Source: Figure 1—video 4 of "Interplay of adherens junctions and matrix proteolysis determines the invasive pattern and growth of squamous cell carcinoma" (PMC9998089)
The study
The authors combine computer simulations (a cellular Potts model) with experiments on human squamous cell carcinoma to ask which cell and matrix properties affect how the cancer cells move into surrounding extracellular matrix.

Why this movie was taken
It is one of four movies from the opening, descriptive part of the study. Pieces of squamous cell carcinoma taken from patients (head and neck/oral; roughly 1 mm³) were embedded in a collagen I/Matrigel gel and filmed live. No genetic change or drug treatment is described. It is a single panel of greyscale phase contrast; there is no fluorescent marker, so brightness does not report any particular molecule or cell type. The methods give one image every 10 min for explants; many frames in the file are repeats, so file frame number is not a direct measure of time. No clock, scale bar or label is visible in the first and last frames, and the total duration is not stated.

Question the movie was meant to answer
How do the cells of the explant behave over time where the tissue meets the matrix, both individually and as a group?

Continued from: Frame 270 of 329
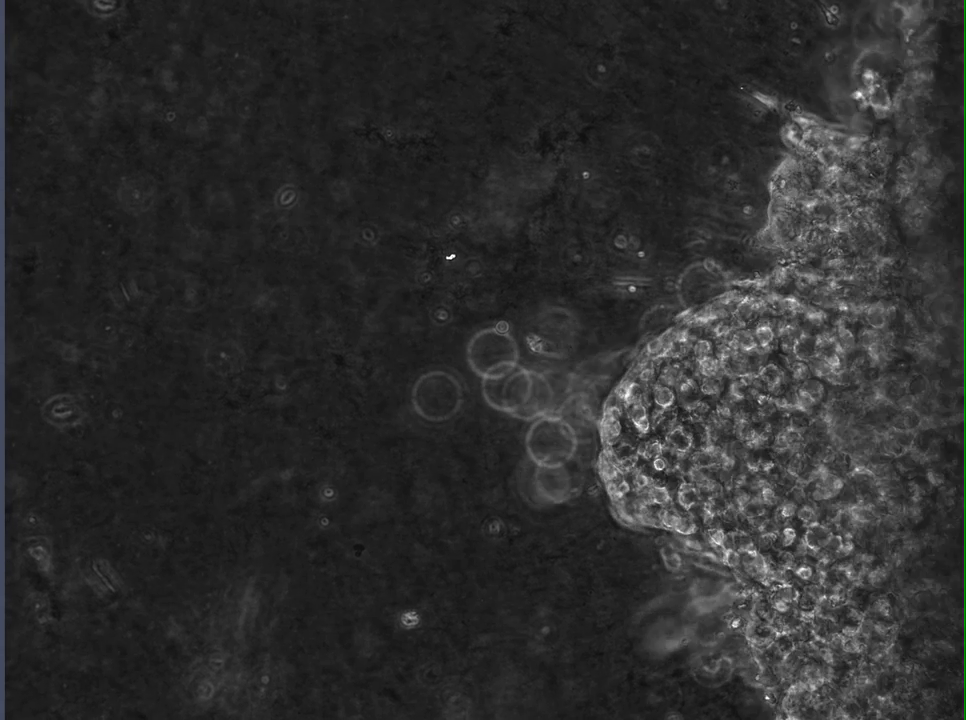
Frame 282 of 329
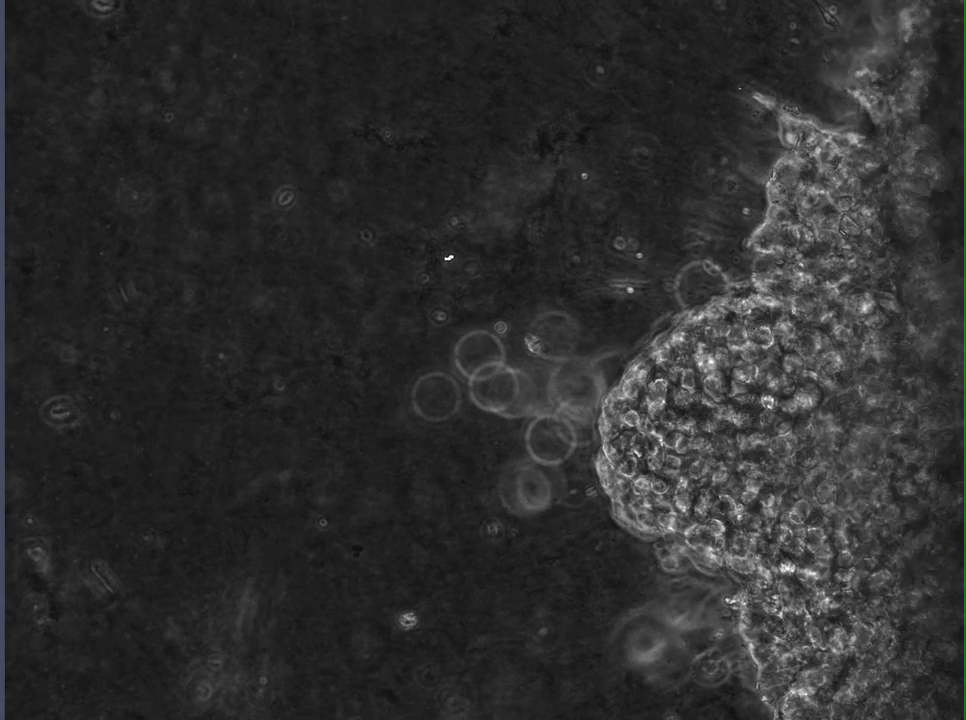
The group still holds its tip, but the upper side lobe reshapes again and the loose bodies outside the rim are on the move. The side lobe's flattened cap sharpens into a peak that runs into the strand. Its flank straightens and its base spreads farther into the gel beside the shoulder, filling more of the upper cleft. Spreading at the base is clear; a contractile pull along the strand is only a guess, since the gel beside it barely shifts.

Outside the main tip, two rings shift outward by about a quarter of their diameter, mostly late, as another appears against the rim and the outermost stays put. The lowest ring moves out by roughly half its diameter and blurs. Rings overlap without deforming one another and shift by different amounts, so separate movements at different depths are likelier than one body pushing another. In the lower cleft, the haze gathers into a large defocused ring that has begun to move outward, so out-of-focus cells now seem likelier there than strained matrix.

Core cells still exchange neighbours, with dark gaps lengthening into lanes. One cell near the lower flank swells brightly midway, then becomes less distinct without clear daughters.

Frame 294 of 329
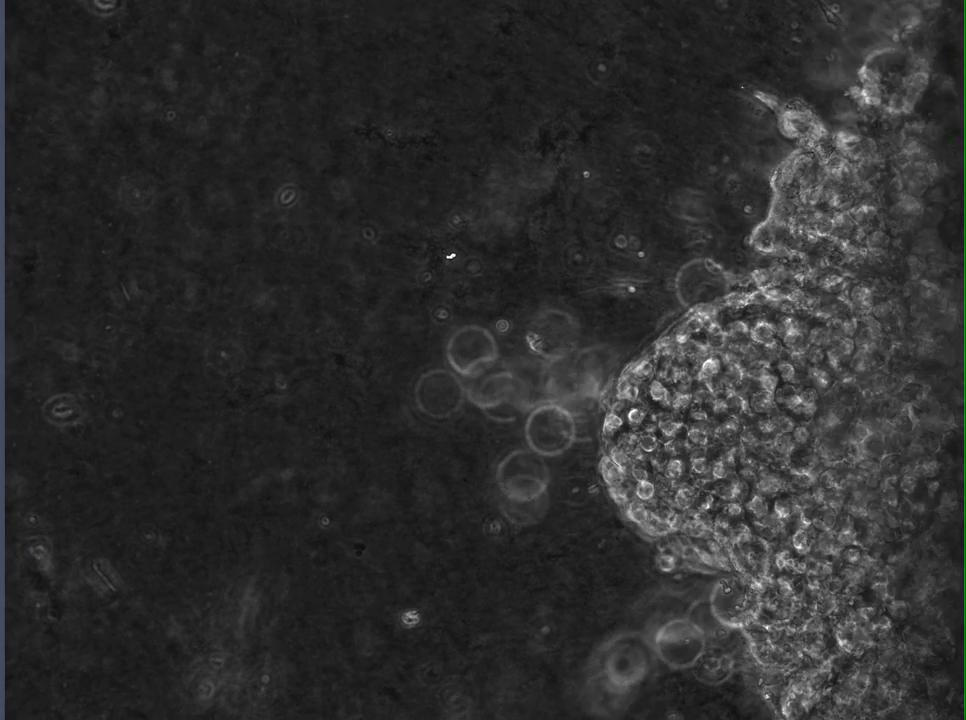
Round bodies are now moving out of the lower cleft while the tumour's main front stays in place. The defocused ring there moves outward by about half its width, or more than one core-cell width, while nearby debris stays still. Late in the interval two thin-walled rings appear behind it, one overlapping the lower side lobe's margin. Both have the same width as the rings off the tip, about twice a core cell, which is best explained by similar cells lying outside the focal plane rather than by large blebs. The steady outward path suggests a cell migrating away, though its identity and its exit from the tumour cannot be seen. The tip rings shift only slightly, except that a blurred one below the tip moves outward.

Inside the main lobe, cells progressively round up and stand apart, with dark lanes between most of them near the tip by the end. The gel stays equally sharp, so this suggests weakened contacts in the core or movement in depth; the rim remains continuous.

At the top of the upper side lobe, the taut oblique edge gives way late to a rounded body beside the strand, and a small bud forms at its base. The elongated cell at the strand has probably shortened and rounded.

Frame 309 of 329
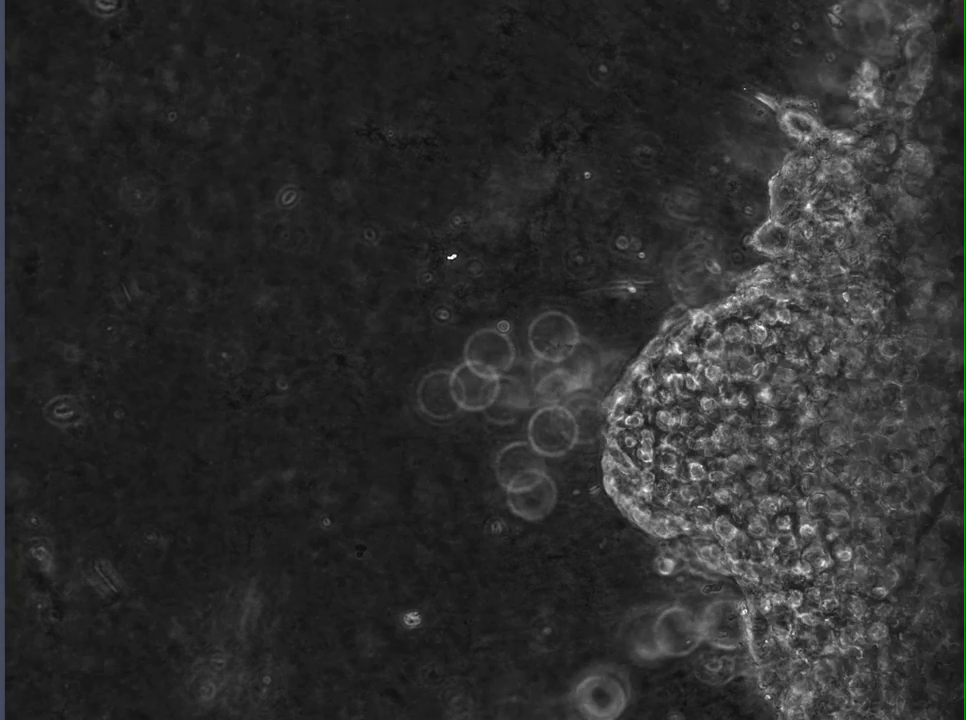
A single body keeps travelling away from the lower cleft while the tumour's main tip stays in place. It moves outward by nearly its own ring width, about two core-cell widths, blurring midway and sharpening again as a bright ring with a dark centre. The two behind it lose their crisp outlines and shift only a little, so they do not follow it as a file and a push from behind is unlikely. This is the clearest sign yet of a cell going into the gel on its own. The lower side lobe's scalloped edge straightens into a taut margin with smaller, more closely packed cells, consistent with rim tension returning.

Off the tip, a ring near the rear of the chain sharpens farther out while its upper neighbour shifts back toward the lobe, so these bodies move independently, without a shared direction. The shoulder ring persists, then abruptly gives way at the end to a faint, broader blur, which fits a change of depth better than bursting.

Core cells still exchange neighbours, with narrower dark lanes by the end, so their loosening was partly temporary. The upper lobe's rounded body lengthens beside the strand, still attached.

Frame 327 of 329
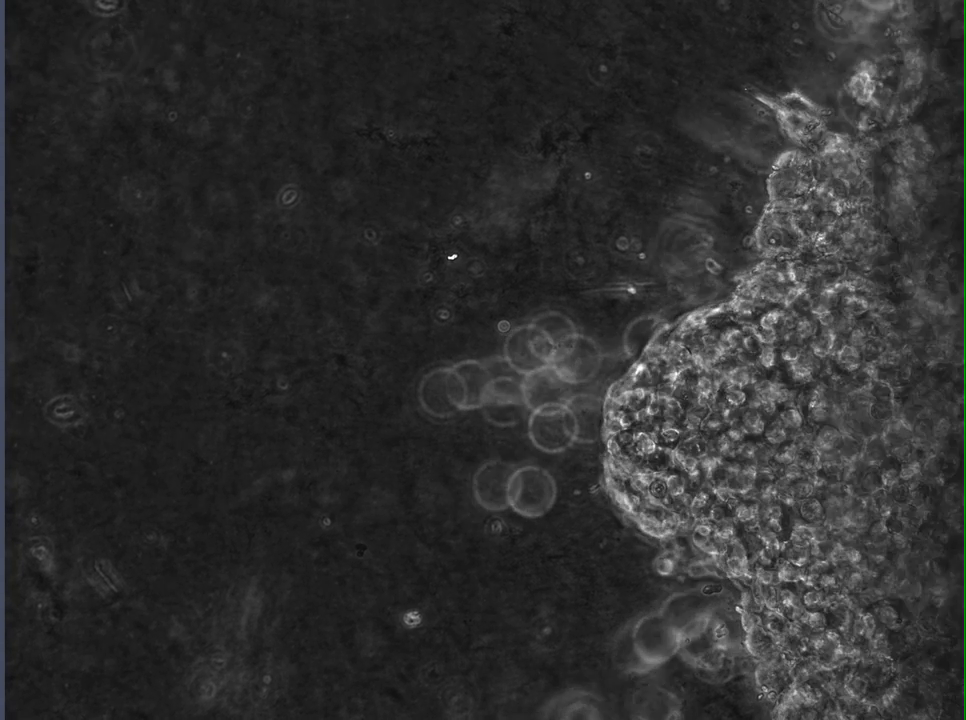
The tumour ends the sequence with a fluid core behind an unbroken rim whose tip is where it began, but with its side lobes joined to it and individual cells outside moving independently. The leading body from the lower cleft continues outward until it reaches the edge of the view, and the two rings behind it now follow by about half a ring width. Off the tip, one ring returns steadily toward the lobe by most of its diameter, while one of the lower pair swings outward, mostly late; debris in the gel stays still. These opposite paths argue against drift or a shared push, so some of these bodies are probably crawling cells. They share one diameter and overlap without deforming, so defocus sets their apparent size. Whether they are tumour, stromal or immune cells cannot be told.

Core cells keep swapping neighbours, and a large, bright one near the tip persists for a while, then dims without clear daughters. The lower side lobe loses its taut edge and turns scalloped. The upper lobe's rounded body becomes angular along the strand and its basal bud merges into the margin, so the side margins still reshape as the clefts fill, while no strand forms.

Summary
This carcinoma fragment behaves as a crowded, fluid core inside a cohesive edge. Core cells rearrange throughout, with dark gaps opening and closing (clear by frames 144 and 216): from one image to the next the core keeps only about half to two thirds of its pattern, the rim about nine tenths, and the gel nearly all, so this is movement and not focus change. Core turnover rises from frames 1–42 to 237–255. It probably reflects weak, renewable core contacts inside an edge held by junctions, actomyosin tension and matrix resistance, though none of these was measured. The main tip makes no lasting advance: a gain of about half a cell width by frame 237 was lost by frame 255, and it ends where it began.

The flanks change more. The side lobes join the main lobe: the dark seams between them fade over frames 144–255, and the clefts fill, the lower one mainly from frame 144 and the upper one after frame 237. The lower cleft's floor moves out by roughly five core-cell widths. At the top of the upper side lobe, what looks like an elongated cell meets a bright strand and changes shape (frames 204–327). Gel marks beside that flank creep inward by about a quarter of a cell width over the movie and distant ones do not, which fits a weak, steady pull. Loose ring-like bodies increase from a few at frame 1 to about ten off the tip by frame 327.

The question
The movie answers it in good part for the group. The cells hold a blunt, cohesive tip and send out no strand, yet the margin broadens as neighbouring lobes merge and fill the clefts between them (frames 1, 144, 216, 282, 327).

Individually, core cells exchange places and sometimes round up brightly, but no division is confirmed. Outside, some single bodies clearly move. One off the shoulder travels five to six core-cell widths at an even pace in frames 84–126, stops, and partly returns after frame 303. Another leaves the lower cleft and moves away continuously from about frame 279 until it reaches the edge of the view. A small cell near the ragged flank rounds up, respreads and moves (frames 105–195). Their identity and exit from the tumour are not seen, so they cannot be called invading cancer cells. Each new image is held for three file frames; at the stated 10 min per image the movie covers about 18 h and the first excursion took a little over 2 h. There is no scale, so distances are in cell widths.

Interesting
1. The lobes merge and fill the clefts between them while the tip stalls (frame 1 against 282–327). Tissue surface tension, or easier movement along concave margins, could drive this. I am confident of the filling, less of the cause. Confocal imaging with a membrane label, with and without myosin inhibition, would test it.

2. The core mixes while the rim holds, which could mean different adhesion or tension in the two layers. In spheroids of other cancer cells, small-pore gels gave solid-like, non-invading states and larger pores gave strands or single cells (PMC11665421). Those states were defined by outward shape, so a mass can fail to form strands while its inside still flows, as seems to happen here. I am fairly confident of the contrast, less of whether cells move in the plane or in depth. Tracking labelled nuclei in three dimensions, staining for E-cadherin, keratin 14 and phospho-myosin, and cutting the rim by laser to measure recoil would test it.

3. Rings of one diameter, about twice a core cell, gather near the tip and some move in opposite directions (309–327). They are probably out-of-focus tumour, stromal or immune cells at a similar depth, perhaps held near the tumour by chemical signals. Their accumulation and independent movement are fairly clear; their identity is not. Z-stacks with live pan-keratin, CD45 and fibroblast markers, plus a viability dye, would distinguish these from dead cells or debris.

